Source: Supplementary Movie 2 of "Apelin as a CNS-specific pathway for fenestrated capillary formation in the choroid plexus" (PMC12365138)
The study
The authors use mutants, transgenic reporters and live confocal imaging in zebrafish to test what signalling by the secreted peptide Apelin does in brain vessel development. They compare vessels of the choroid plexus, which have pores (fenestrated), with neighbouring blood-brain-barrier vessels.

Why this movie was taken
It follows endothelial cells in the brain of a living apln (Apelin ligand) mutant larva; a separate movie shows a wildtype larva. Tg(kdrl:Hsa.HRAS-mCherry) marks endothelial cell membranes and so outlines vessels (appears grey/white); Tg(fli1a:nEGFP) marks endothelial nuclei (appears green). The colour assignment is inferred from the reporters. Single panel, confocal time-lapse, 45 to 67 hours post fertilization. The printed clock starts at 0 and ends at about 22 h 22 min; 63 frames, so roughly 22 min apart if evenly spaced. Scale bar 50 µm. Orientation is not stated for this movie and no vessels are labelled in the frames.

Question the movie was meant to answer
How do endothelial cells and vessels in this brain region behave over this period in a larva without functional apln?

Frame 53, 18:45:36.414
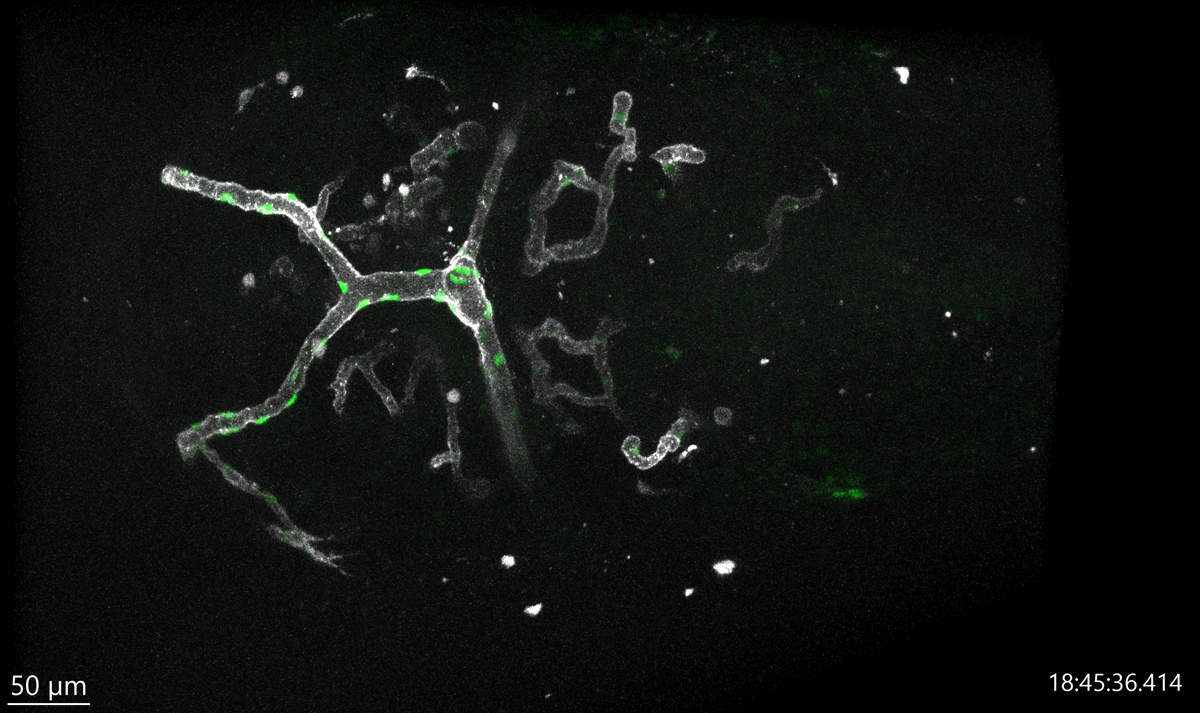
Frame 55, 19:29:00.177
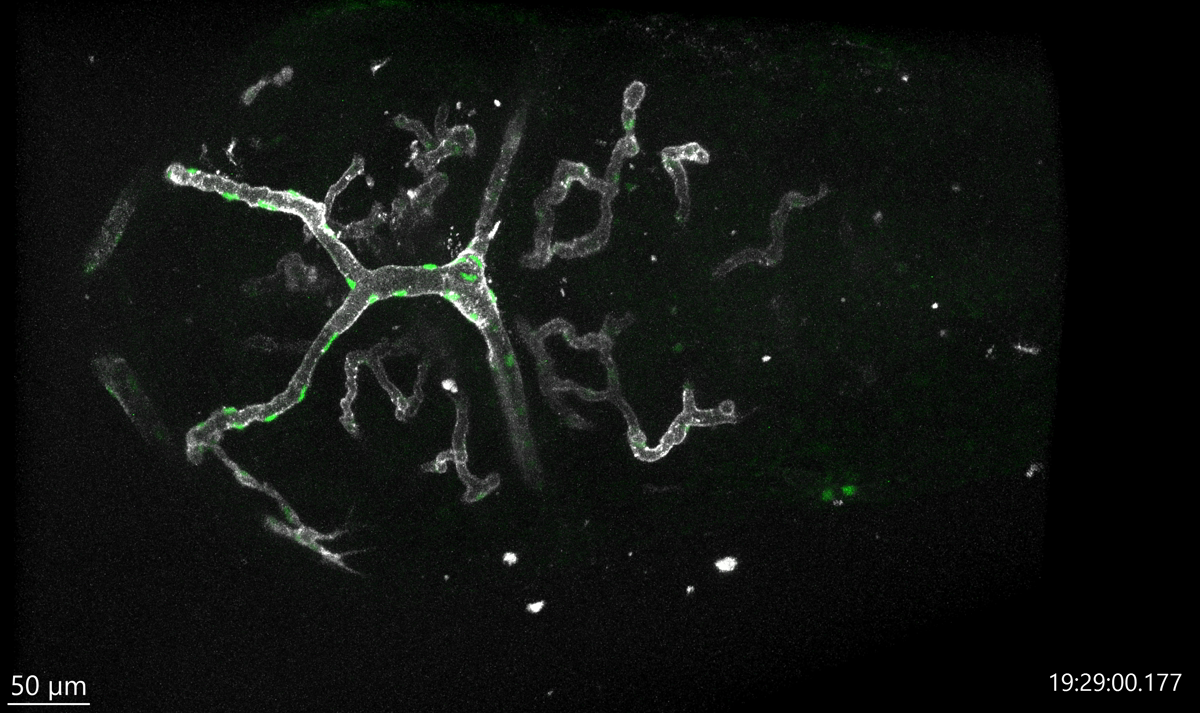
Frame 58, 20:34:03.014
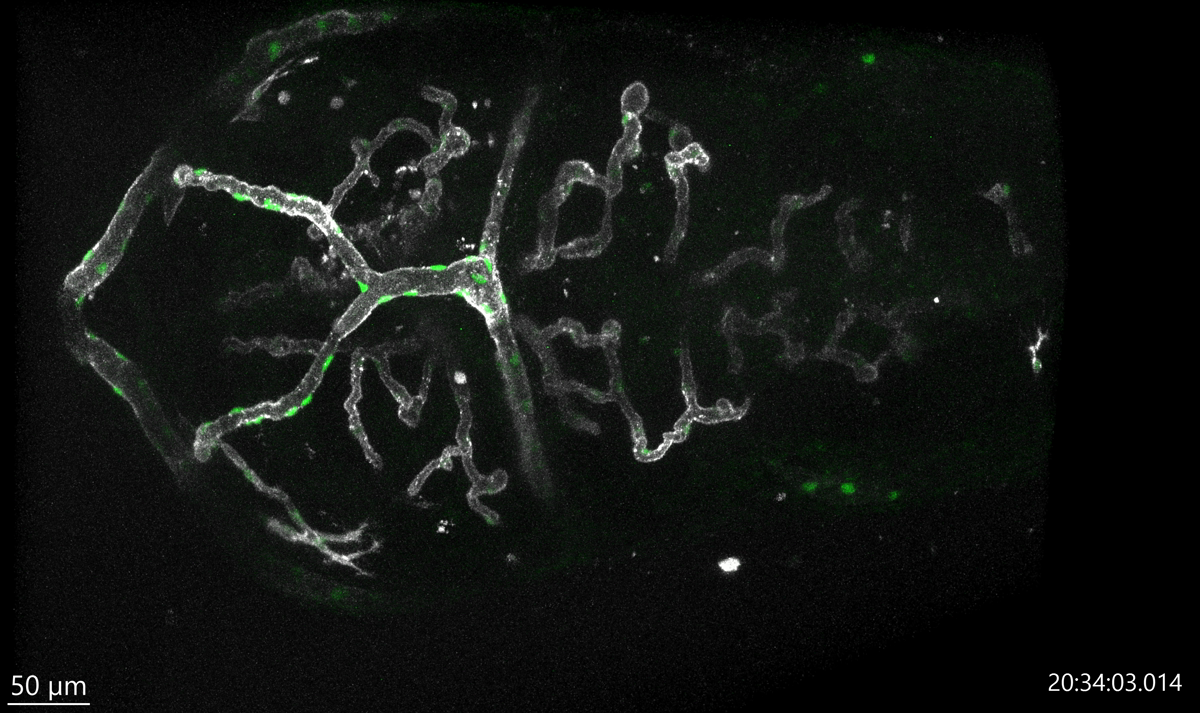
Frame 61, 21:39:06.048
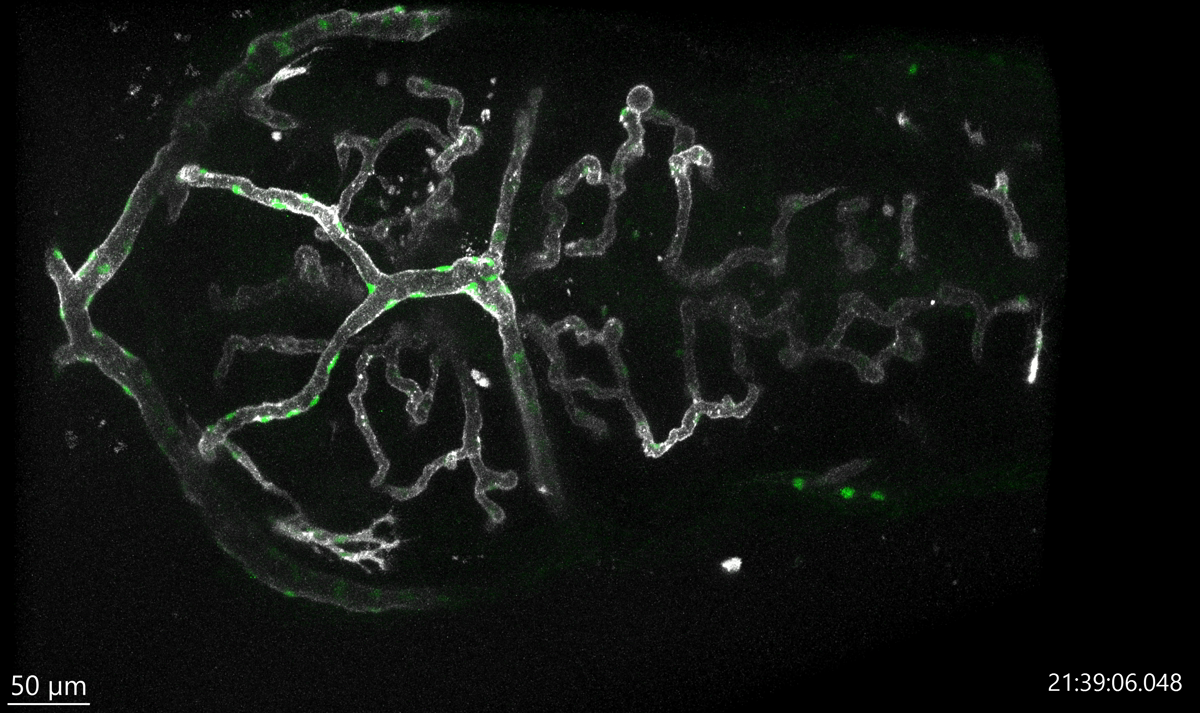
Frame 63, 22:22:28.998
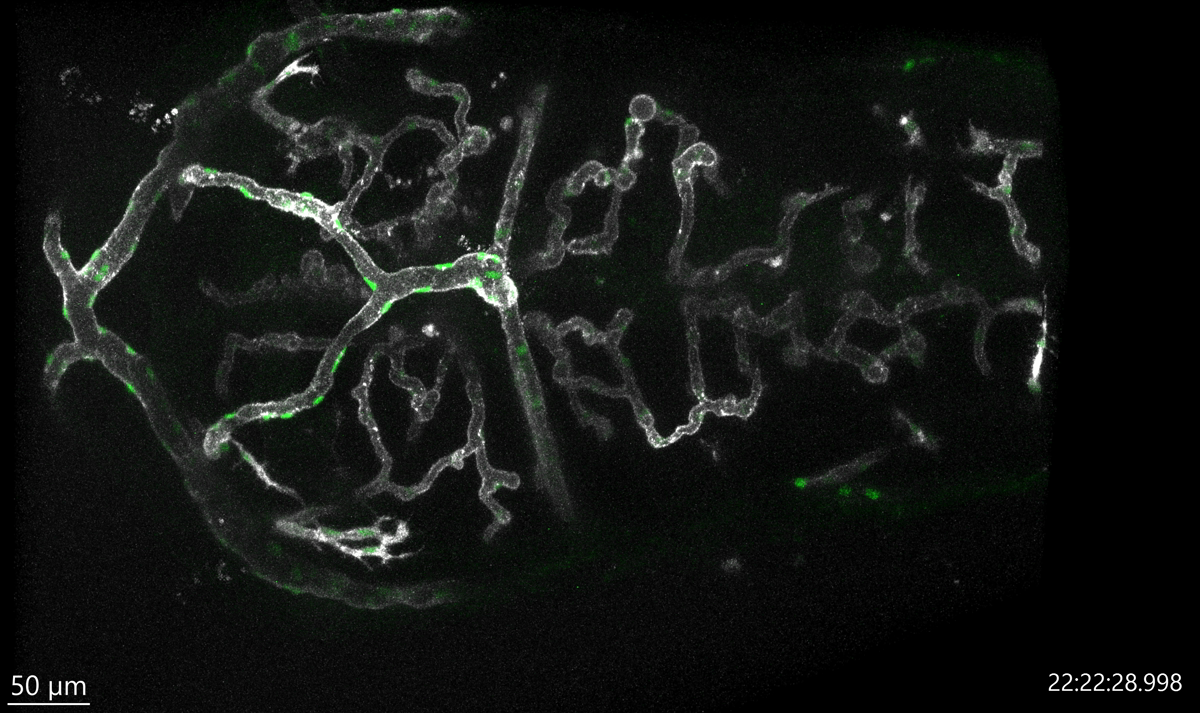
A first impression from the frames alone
A membrane-rich bulge forms on the rear-facing side of the junction as the movie ends, near where the missing DLV should start. In the last frame the junction shows a new bright, rounded HRAS-mCherry mass on the side facing the hindbrain, absent at 21:39. Earlier crowding sat mainly at the base of the other, bent-side MCeV. This could be a late DLV bud (delay, not absence), another abortive swelling, or a folded wall. The movie stops before these can be told apart, and the distinction decides whether apln loss blocks or postpones DLV initiation.

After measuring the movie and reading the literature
Last-frame vessel bulge is probably a dividing cell
In one Apelin-mutant zebrafish larva a bright lump appears on a brain-vessel junction in the final movie frame, but that cell's nuclear label disperses as the lump brightens, as in two clear cell divisions of the wildtype movie, so it is more likely one vessel cell rounding up to divide than a late-starting vein; the division itself was not seen.

The dorsal longitudinal vein (DLV) normally starts where the midcerebral veins meet. In this apln mutant it never starts, so a bright lump on the rear-facing wall in the last frame invites the thought that it is merely late. The decisive test, what the lump does next, cannot be run, because the movie ends.

The lump is real: one cell in one larva. Its bright membrane area is 21-43 px in frames 57-61, 77 in frame 62 and 248 in frame 63, about 8.5 by 19 um. Global brightness and nuclear counts are ordinary. The wall mainly thickens; no tip or filopodium is visible.

The nucleus is the clue. One endothelial nucleus sits on this wall until frame 61, pales in frame 62 and is nearly gone in frame 63 (9287, 3112, 926). Display clipping would still leave at least 3671, so green is lost or dispersed. A bud or fold does not predict that. Mitotic entry does, since nuclear-localised GFP spreads when the nuclear envelope opens (established knowledge).

In wildtype, two cells show bright compaction with dispersed green and then two nuclei: frames 38-42 and frames 1-3 at the DLV base. A strict one-step scan found five wildtype hits in 1183 steps, of which two were clear divisions, two moving nuclei and one unresolved, and one unresolved mutant hit in 1043, frame 48 at this junction. That scan misses the present event, whose onset takes two steps. A two-step scan catches it, with the second largest membrane gain of 42 hits, but is unspecific: most hits displayed are moving nuclei. A second nucleus, on another vein arm, also turns diffuse in frame 63, so the change is not special to the DLV site.

I therefore read the lump as probably one cell rounding up to divide, about 75% likely. Seen: brightening, thickening and loss of nuclear green. Untested: chromosomes, daughters, depth and any effect of apln. Contraction, death or a bud remain possible at lower odds.

The block-or-delay question does not hang on this frame. The paper scored no DLV in 15 mutants at 72 hpf and only isolated mutants with a full or partial DLV at 96 and 120 hpf, with further examples in Supplement Fig. 10. In wildtype, 0 of 19 tracked cells from this region divided in the recorded window while moving to new vessels, so a division would not mark vein initiation. Mitotic rounding in zebrafish vessels is already described. The event is ordinary.

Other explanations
Late DLV bud (about 5%): right neighbourhood, but no elongation, tip or filopodium in the single frame available; a bud does not predict nEGFP loss. A dividing cell could also later join a sprout; untestable here. 
Abortive swelling, fold or local contraction (about 10%): the spherical swelling of frames 31-47 keeps a thin wall and bright nuclei. Frame 48 at the same junction is a one-frame bright collapse with green 16420, 1508, 21760 and no clean gain of a nucleus (about three before, three or four after), so local contraction or display masking can perhaps mimic the signature. A fold should not erase green in unclipped pixels. 
Endothelial death (about 5%): nuclear GFP loss and rounding fit; no fragments or condensed body in frame 63, but one frame cannot exclude it. 
Overlying surface or immune cell (about 3%): the mass lies within the vessel outline and on the nucleus. 
Last-frame or motion artefact (about 2%): the second paling nucleus in frame 63 is a warning, but global nuclear and membrane measures are ordinary.

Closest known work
Nearest: PMC4610218 (opened, passages): endothelial mitotic rounding, cytokinesis and lumen collapse in zebrafish trunk vessels. Same behaviour; differs in vessel, genotype and reporters. Left as new: only that one probable division entry is seen at the apln-mutant junction, an instance and not a finding. 
PMC13078597 (opened, passages): the MCeV segment near the junction supplies DLV cells; 0 of 19 photoconverted cells divided in the recorded window. Same site, wildtype and earlier; a division here is thus not evidence of DLV initiation. 
PMC7567607 (opened, passages): Apelin receptor mutants have fewer ISV endothelial cells and slower sprout elongation; other vessel. 
PMC7840183 (opened, passages): about half of vegfab or vegfc mutants lack the DLV at 54 hpf; same vessel, other pathway.

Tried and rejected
Frame 48 as a proven earlier division: nuclei overlap, no clean gain counted. Membrane-only blob detector: 39 and 78 hits, many debris. Two-step signature scan: includes this event but mostly moving nuclei, so not used as proof of specificity. Chord measure of outward protrusion: contaminated by neighbouring vessels. Clipping as the whole cause of green loss: rejected by simulation. Last-frame global effect: not found.

